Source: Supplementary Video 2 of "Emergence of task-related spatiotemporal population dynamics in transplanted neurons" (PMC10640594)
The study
The authors put embryonic (E18) mouse cortical cells into the cavity left by a stroke in the primary motor cortex of adult male wild-type mice, and image the transplanted neurons for about 3 months with a head-mounted miniscope and implanted prism lens while the mice train on a reach-to-grasp task.

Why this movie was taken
To show behaviour and calcium imaging together. Left: side camera (200 Hz) of a mouse reaching for a food pellet through a small window; a tone and window opening start each trial, and LED flashes synchronise the recordings. Top right: miniscope calcium imaging (10 Hz). Only donor neurons carry GCaMP6f (Syn1-Cre or CaMKIIα-Cre; which one is not stated), brighter when calcium rises. Circles mark six cells, labelled by the authors' trial-to-trial test as task modulated (green, c4-c6) or non-modulated (blue, c1-c3), with their traces alongside. Bottom right: activity heat map, one row per neuron; blue vertical line, pellet touch. Playback is labelled 1x, later 0.2x. Weeks after implantation and scale are not stated.

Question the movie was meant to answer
How does the activity of individual transplanted neurons relate, if at all, to the reach and pellet touch?

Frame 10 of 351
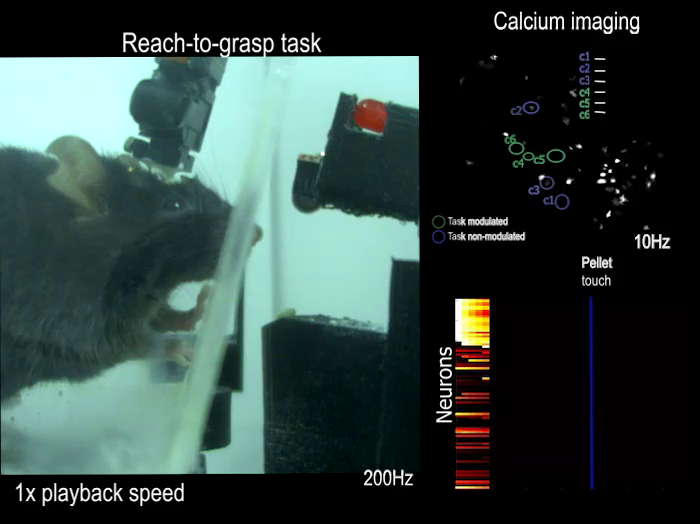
The tissue under study is a graft: embryonic cortical neurons placed in a stroke cavity in adult motor cortex. In an intact mouse, motor cortex, working with thalamus, basal ganglia, cerebellum and spinal cord, helps drive the skilled reach, while touch and proprioception report back. For donor neurons to take part, host axons would have to synapse on them. GCaMP6f, carried only by donor cells, reports calcium entering mainly during spiking, so it can show whether their firing follows the reach or pellet touch, but not whether it drives the movement.

At this moment the mouse waits at the window with its forepaws held back beneath its chin and the pellet untouched beyond the barrier. The graft is already active: many donor somata are bright, especially in a dense cluster away from the circled cells, while c1-c6 are dim or dark and their traces have barely begun. One block of neurons, about a fifth of the rows, starts near maximum and loses about half its signal in the first 0.4 s, as expected when GCaMP6f signal decays after earlier firing. The rows are probably sorted by peak time, so that block alone does not prove synchrony. This activity precedes contact and could be spontaneous, or linked to the cue, posture or preparation.

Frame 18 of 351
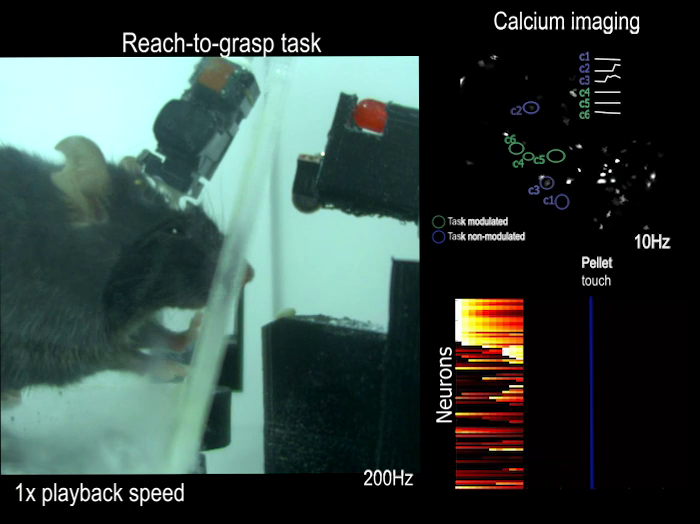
Donor neurons keep firing on their own schedules while the mouse repositions. It pulls its snout back from the window, opens the digits of a forepaw beneath its chin, then lowers its head and pushes its nose forward again. No paw reaches for the pellet, and touch is still about a second away.

The first circled cells to respond are non-modulated: c3's trace steps up, then c2's about 0.3 s later, while c1 and task-modulated c4-c6 stay flat. Calcium has therefore risen in c3 and c2, probably through brief spiking, without a reach. A non-modulated neuron need not be silent; its firing may simply lack a consistent relation to the task across trials. Head movement, sensory input or spontaneous firing could explain these rises.

A second, smaller group of neurons peaks as the first block dims, so activity is staggered across the graft. That first block is still partly active, so its cells may have fired strongly or more than once.

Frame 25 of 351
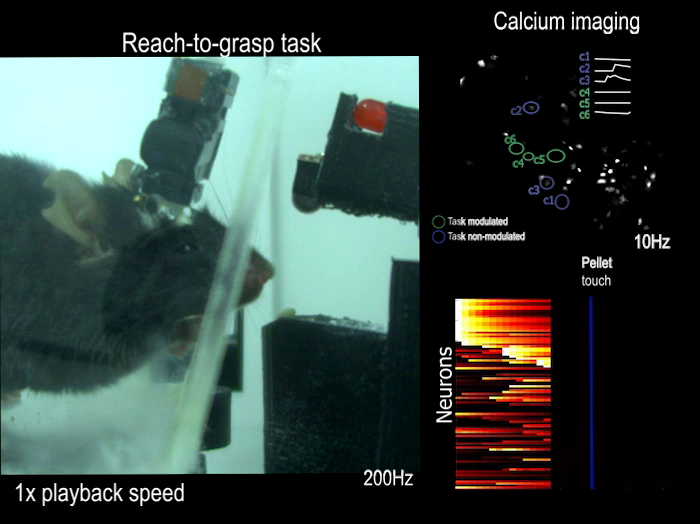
The mouse is still in its approach phase, using the head rather than the paw: over about 0.4 s it pushes its snout through the window toward the pellet, lifting its muzzle and shifting its head, while a forepaw stays folded under the chin. Rats locate the pellet by smell, helped by whisker and nose touch, before they reach (PMC5826357), so this is probably orienting and postural preparation in the mouse too. Touch is about 0.6 s away.

Task-modulated c4-c6 stay flat throughout, so this head advance alone has not detectably engaged them in this trial. Non-modulated c3 and c2 are now past their peaks and declining slowly, with c1 still quiet, which fits calcium clearing after brief firing that did not persist through the advance.

Elsewhere, a few more donor neurons reach peak brightness in turn, extending the staggered pattern, though sorting by peak time would make any activity look sequential. The earliest block keeps dimming unevenly; its lingering signal may reflect continued firing in some cells.

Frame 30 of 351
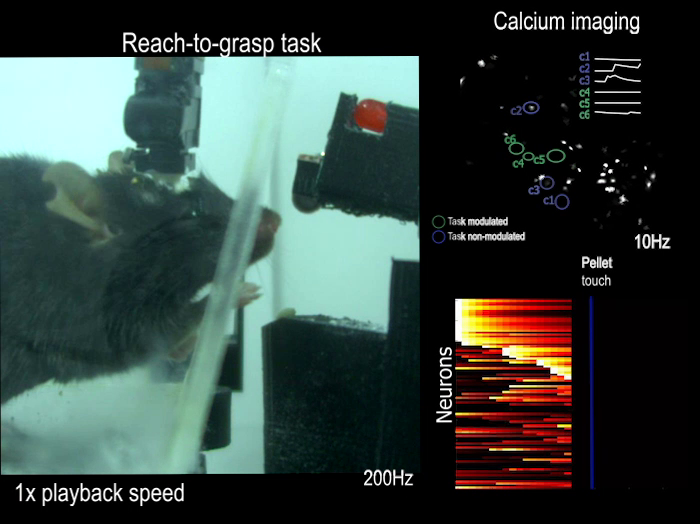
The mouse now switches from head-led approach to the reach itself. It pitches its head up, clearing space beneath the muzzle, while one forepaw unfolds from under the chin, rises and passes through the window with its digits parted. The pellet is still untouched, with contact about 0.3 s away. Shoulder and elbow muscles are probably lifting and carrying the limb forward while the digits open for the grasp.

Lift has not yet clearly recruited the task-modulated cells: c4 and c5 stay flat, and c6 shows only a bump too small to call a response. GCaMP6f rises after spiking and is sampled every 0.1 s, so firing that has just begun could still be hidden. Non-modulated c2 brightens again, so its activity did not simply end after the first rise. The traces have drawn one or two samples more than the heat map here, so this rise belongs to the reach but cannot be pinned to lift; one coincidence does not make it reach-related. c3 returns to near baseline. Other donor neurons reach their peaks now, including a newly bright cell in the dense cluster, so lift coincides with activity in part of the graft.

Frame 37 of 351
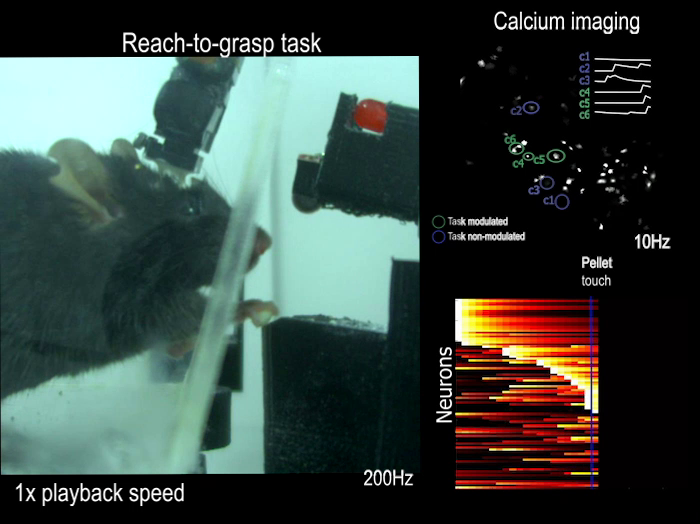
The task-modulated donor neurons now switch on one after another around pellet touch, within about 0.3 s. With its digits spread, the mouse drives its forepaw out, then brings it down and closes it over the pellet as the head tips forward. c4 brightens first, in the last 0.1 s sample before contact; c5 follows in the sample that starts at touch, and c6 one sample later. Touch is therefore unlikely to have started c4's rise. Its firing could reflect host motor signals or proprioceptive feedback, while c5 and c6 could carry either these signals or skin contact; 10 Hz sampling and indicator lag cannot separate them.

A brain shift during head tilt is an unlikely cause, since c1 and c3 stay quiet and the other circled cells jump in separate samples rather than together. Across the graft, about a tenth of the neurons first peak in the single sample ending at touch, against roughly 2% in most earlier samples. Sorting creates the diagonal, but not that many shared peaks, so common drive, probably through host synapses, is plausible. One trial shows neither consistency nor control of the grasp.

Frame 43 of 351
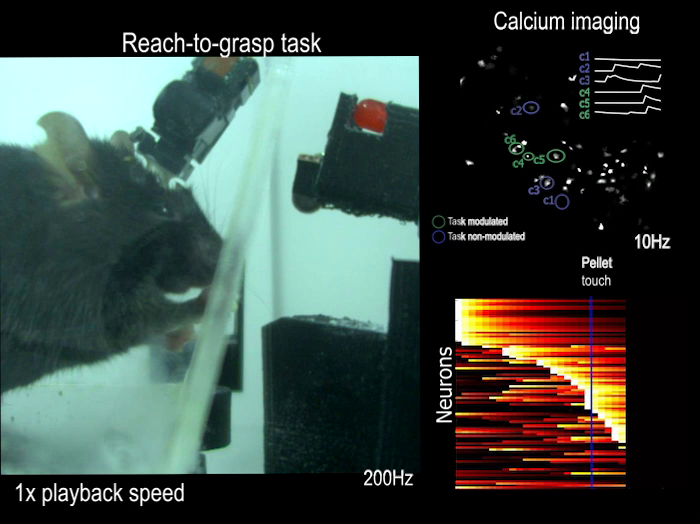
The mouse now turns the grasp into a retrieval: the forepaw closes on the pellet, draws back through the window and rises toward the mouth as the head lowers to meet it. This reversal probably swaps limb extensors for flexors, guided by touch and proprioception from the loaded paw.

Task-modulated c4-c6 have already peaked and decline slowly through the retraction, so in this trial their main firing clusters around late extension, touch and grasp. Residual calcium could still mask weak later spikes. Non-modulated c3 now rises sharply. Its trace places this seven samples after c4's rise, or about 0.6-0.7 s after touch, later than the retraction playing beside it, because the trace is drawn ahead of the behaviour. It also fired before any reach, which fits activity not tied to one phase of the task. c1 stays flat and c2 fades.

Several previously dark donor neurons brighten during withdrawal, but each new sample adds a smaller peaking group than contact did. Recruitment thus continues past touch, perhaps from limb feedback, host retraction signals or ongoing spontaneous firing.

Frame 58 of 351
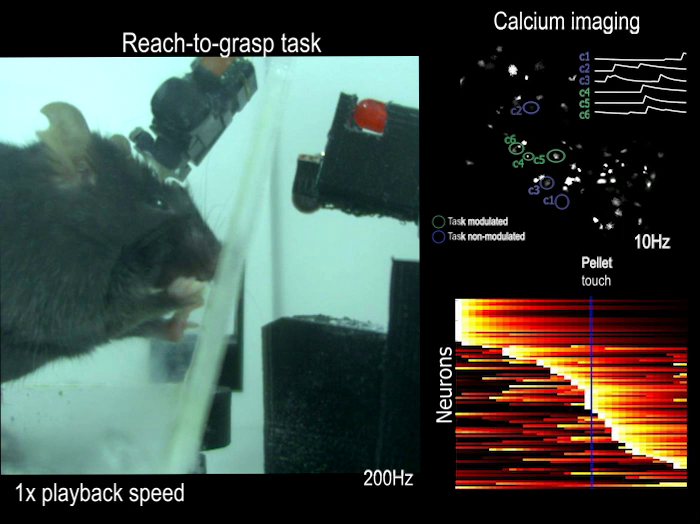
The mouse has moved from retrieval to what is probably feeding. For about half a second it keeps its lowered muzzle close to the grasping paw, then it lifts its head slightly and raises its forepaws to its mouth. Whether it is chewing or swallowing cannot be seen.

Task-modulated c4 and c5 keep declining in their traces, and c6 adds only a very small second step about 0.8 s after touch, so paw-to-mouth handling does not strongly re-engage them and their large response stays confined to the reach and grasp. c5's soma does brighten once more in the calcium image without a matching step in its trace, so an overlapping cell may contribute. Non-modulated c3 decays too, while c1, nearly silent until now, rises at the very end, about 1.5 s after touch; its firing could reflect oral or forepaw feedback, or be spontaneous.

Across the graft, new peaks become sparser after withdrawal, but as the forepaws lift, several donor neurons near c1 and in the dense cluster brighten, and some that had peaked earlier brighten again. Graft activity therefore outlasts the reach, with different cells active in different phases.

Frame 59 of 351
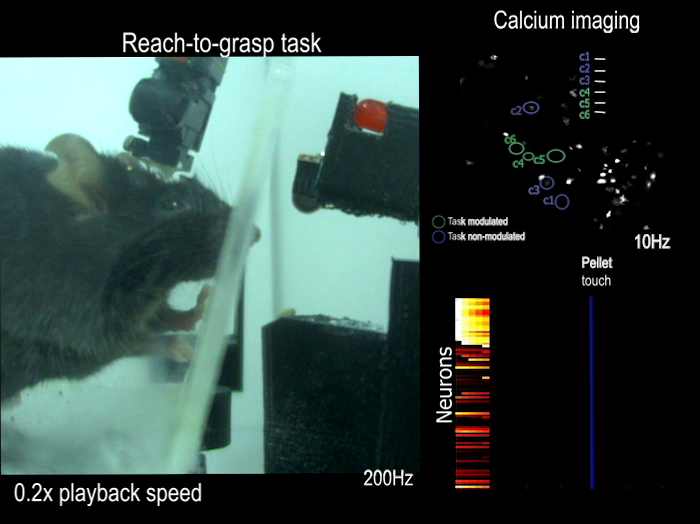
The mouse has not gone back to waiting within one frame. The movie restarts what appears to be the same trial at one-fifth speed, since the opening heat-map pattern matches, so the sudden dimming of donor neurons is not physiology. The graft is again about 1.5 s before touch, with the forepaws under the chin and the pellet on its post.

The jump does set feeding beside waiting. Task-modulated c4-c6 still held calcium from the grasp at the end but are dark with flat traces here, so their signal rose from a quiet baseline. Parts of the dense cluster are bright in both states, so donor firing there does not require a reach.

The first block only fades from its opening sample. Its cells probably fired before the window began and were grouped there by sorting, rather than firing together. Slow playback will resolve paw movements better, but calcium timing remains limited to 0.1 s.

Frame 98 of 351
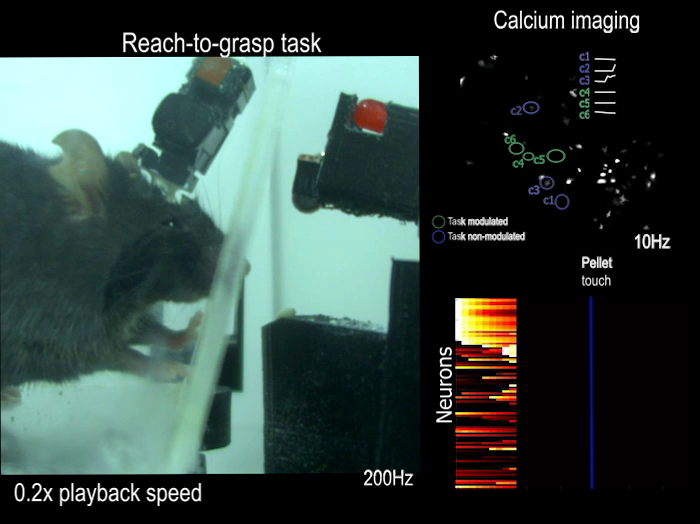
The mouse is making a postural adjustment before the reach, and slow playback separates its steps. Over about 0.4 s it withdraws its snout, spreads the digits of a forepaw held under its chin, then pitches its head down and pushes its nose back into the window, about 1.1 s before touch.

Non-modulated c3 steps up during the withdrawal, whereas c2 rises about 0.3 s later, with the head dip. c3 adds a smaller second step close to c2's rise, so their first responses were separate events but the later one may be shared. The second peaking group brightens while the digits are spread and the snout is still back; the forward push therefore cannot have triggered it, though paw or neck movement, or spontaneous firing, could have.

Task-modulated c4-c6 stay flat, so opening the digits without extending the limb does not detectably engage them. The head pitches strongly without disturbing their traces, which further weakens brain movement as the cause of their later rise. This is the same trial replayed, not a second confirmation.

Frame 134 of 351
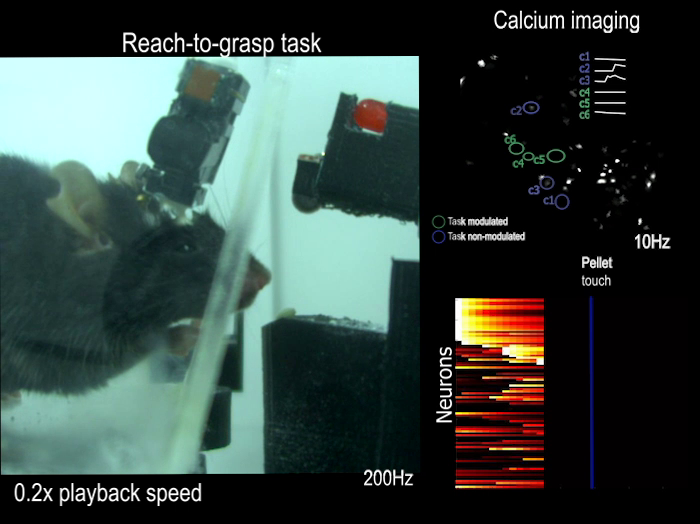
The mouse carries its head to the pellet in two steps, ending about 0.7 s before touch: the snout pushes through the window over roughly 0.25 s, then nearly stops while the head pitches up around it and the opened forepaw folds back under the chin. This is probably pellet sampling followed by neck and shoulder adjustment for the reach.

Non-modulated c2 stops rising and starts to fall during the advance, so its spiking was probably brief and tied to nothing sustained in this movement. c3 fades after its small second step. Task-modulated c4-c6 stay flat through both head steps and the forepaw folding.

A few donor neurons, including one at the far edge of the graft, brighten while others dim. They do so in the same calcium frame as c2's soma, although c2's trace had already risen before the snout advance. The image is therefore late here, and these cells probably fired with c2 rather than with the head lift. Turnover this sparse looks like independent firing or mixed inputs.

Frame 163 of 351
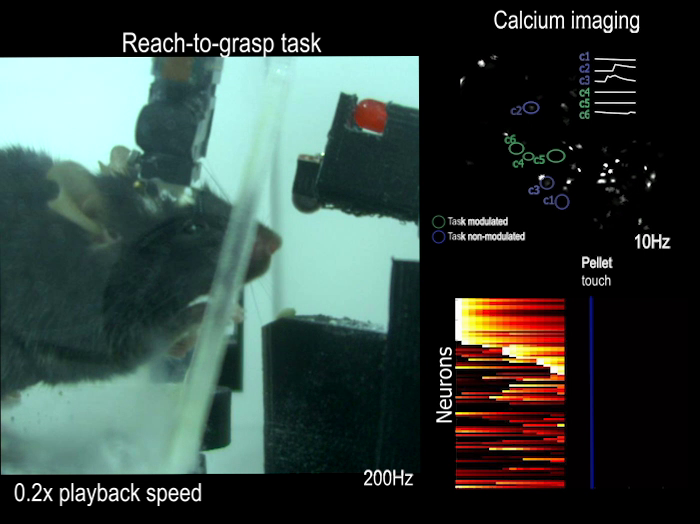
The mouse now starts the limb movement. Its head tilts gradually at first, then pitches up quickly over the last 0.1-0.15 s, while the forepaw unfolds from under the chin and rises to the window, about 0.4 s before touch. Neck extension and limb lift thus overlap, probably as one coordinated action that clears space below the jaw for the arm.

Task-modulated c4 and c5 stay flat through this lift, so any calcium response to launching the limb is below detection here. c6 shows a small step near its onset, which could be weak early firing or noise and needs other trials to interpret. Non-modulated c2 and c3 keep decaying and c1 is quiet; c2's second rise, noted at frame 30, is not yet visible, so it must follow the start of lift.

Only a few donor neurons peak in each new sample, so lift onset recruits no large shared group like the one at contact.

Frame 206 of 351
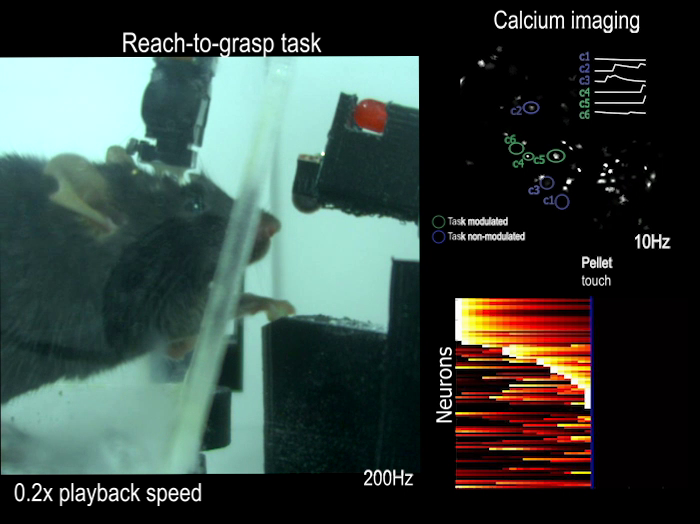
The mouse carries the reach from launch to contact in about 0.4 s. The forepaw advances from beneath the jaw through the window, extends with its digits opening, then arches over the pellet and drops onto it, probably combining elbow and shoulder extension with wrist pronation.

Task-modulated c4 responds first among c4-c6, in the last 0.1 s sample before touch, so pellet contact is unlikely to have started it; host motor or proprioceptive input remains plausible. c5 also appears to rise just before contact, but its trace is drawn about one sample ahead of the heat map. Its rise is one sample after c4's, which places it at touch, so skin input remains possible. c6 is still flat.

Non-modulated c2 brightens one sample before c4, during late extension with the digits spread, so activity during one reach does not distinguish the classes. c1 stays quiet and c3 low.

The largest new peaking group, about a tenth of the neurons, appears in the sample ending at touch. Common GCaMPs take on the order of 0.1 s to reach half their rise after a spike, with fast variants quicker (PMC10060165), so some of those cells probably fired during extension.

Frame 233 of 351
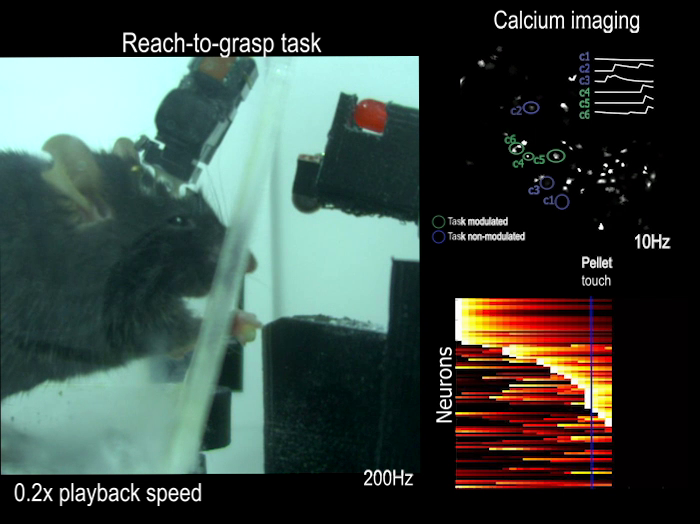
The mouse turns contact into a grasp and begins retrieval within about 0.3 s. The digits curl over the pellet in roughly the first 0.1 s. The forepaw then draws back to the window while the head pitches down and the snout withdraws, so grip precedes most of the retraction.

Task-modulated c5 reaches its peak in the first heat-map sample after touch and c6 in the second, during digit closure. This fits input from skin or proprioceptors, but a grasp command is equally possible, and indicator lag leaves room for spiking at or just before contact. c4 and c5 already decline by the end, so the three donor neurons respond in sequence, one sample apart, with no renewed firing detectable during withdrawal.

c1 and c3 stay quiet through the strongest head pitch, again arguing against brain movement. c3's later rise has not begun, so neither touch nor early retraction triggers it promptly.

Scattered donor neurons still brighten, including one near the graft edge beyond c1 and others near c2, but in smaller groups than at contact.

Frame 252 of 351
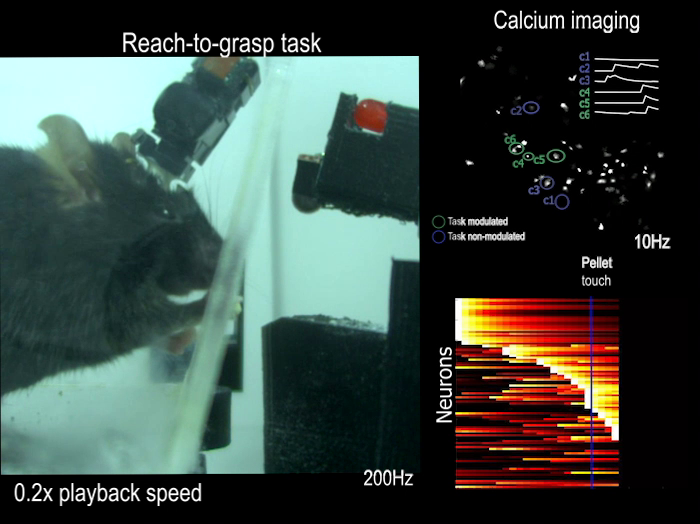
The mouse continues the retrieval, bringing snout and paw back together. Over about 0.2 s the muzzle withdraws behind the window, and the forepaw, still gripping the pellet, draws in after it. The gap between jaw and forearm narrows, probably through combined elbow flexion and head lowering.

Non-modulated c3 brightens in the calcium image while the paw is still outside the window, yet neither its trace nor the heat map has reached that rise. The image therefore runs ahead of the other panels here, and c3's firing cannot be assigned to the outward part of the retraction; arrival of the paw or pellet at the mouth is not excluded as its trigger.

Task-modulated c4-c6 keep fading without a new rise, and c1 stays quiet. A donor neuron at the graft edge beyond c4 and c6 also brightens strongly, and the newest peaking group is sizeable, about two-thirds of the group at contact. Neurons recorded 0.3-0.4 s after touch thus include another partly shared peak, from movement feedback, motor input or spontaneous firing.

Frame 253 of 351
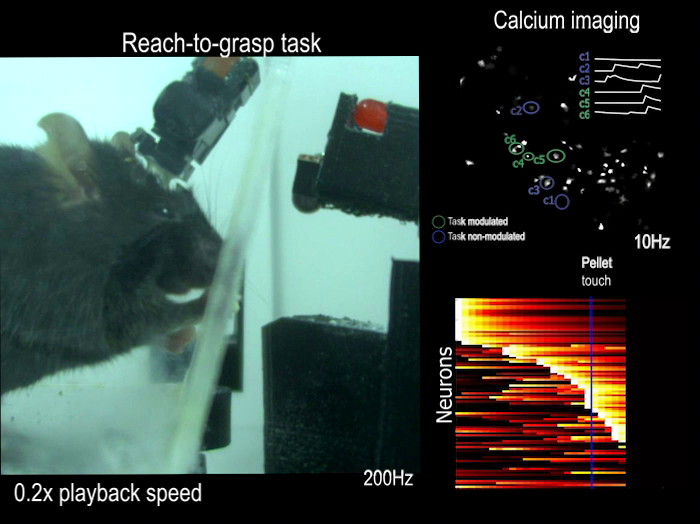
Non-modulated c3 has fired again: its trace now climbs steeply, matching the soma that had already brightened, while the mouse has barely moved in what is probably about 10 ms. The rise is therefore not a new response to this instant. Counted along the trace, it comes seven samples after c4's, about 0.6-0.7 s after touch, whereas the behaviour has reached only about 0.5 s. The trace is thus drawn ahead of the movement, and the firing probably belongs nearer to the paw's arrival at the mouth. It is c3's second transient in the trial, the first having come before any reach, so the cell probably receives mixed input or fires spontaneously rather than following one phase.

Task-modulated c4-c6 keep decaying and c1 stays flat, so c3's firing is not shared among the circled cells.

Very few donor neurons peak in the newly added heat-map sample, far fewer than in the one before. Recruitment after the grasp is thus uneven, and the sizeable group I noted at frame 252 was brief.

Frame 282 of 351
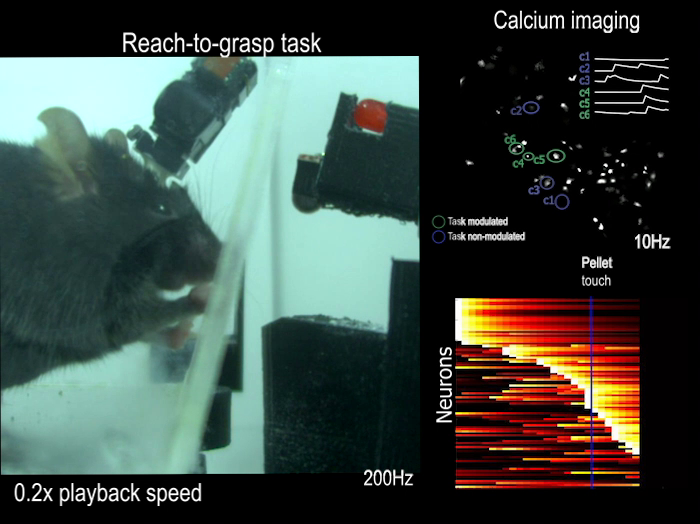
The mouse moves from retrieval to bringing the paw to its mouth, about 0.5 to 0.75 s after touch. The head stays almost still behind the window while the forepaw rises to the lips and the other paw comes into view beneath the chin, probably through elbow flexion. Whether the pellet has been released into the mouth is hidden.

Non-modulated c3 peaks and already declines in its trace, so its spiking was probably a brief burst. On the heat map, a neuron with c3's two-transient pattern reaches its maximum 0.6-0.7 s after touch, as the paw nears the mouth, so forelimb or oral feedback could drive it as well as spontaneous firing. The traces of c4 and c5 keep decaying, while c6 and c1 show only very small steps. c5's soma brightens again in the calcium image without a step in its trace, so an overlapping cell may contribute; no circled cell clearly responds strongly to the paw's arrival except perhaps c3.

At the graft edge beyond c1, a donor neuron brightens beside one already active. The two new heat-map samples together add fewer peaking neurons than contact did alone, so recruitment continues but is waning.

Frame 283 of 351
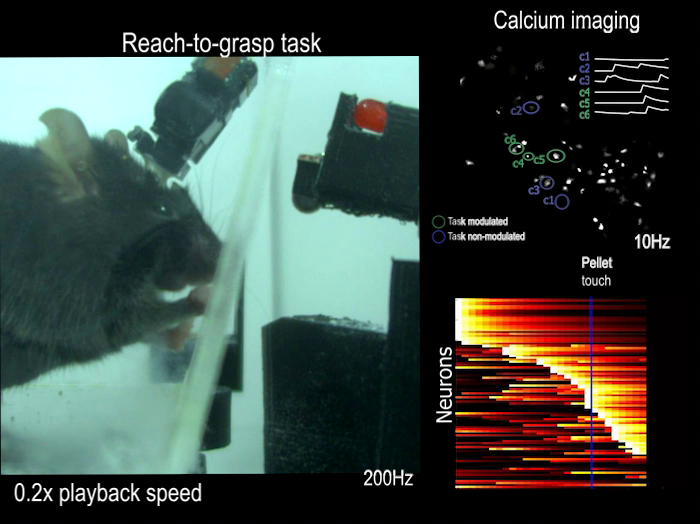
The mouse is holding its forepaws at its mouth, essentially unmoved since the previous frame, probably about 10 ms earlier. No new phase of the movement has begun.

The heat map nonetheless gains another 0.1 s sample, about 0.75 s after touch, and almost no donor neurons reach a first peak in it. The few at maximum were already close to it one sample before, so this is probably calcium still accumulating from spikes fired as the paw approached the mouth, rather than fresh recruitment. Most neurons that peaked around contact and withdrawal keep fading. Simply holding the paw at the mouth therefore draws in no large new group here, which supports the waning I described and contrasts with the shared peak at contact.

The calcium image and the c1-c6 traces have not advanced with the heat map, so their apparent stillness says nothing new about those cells.

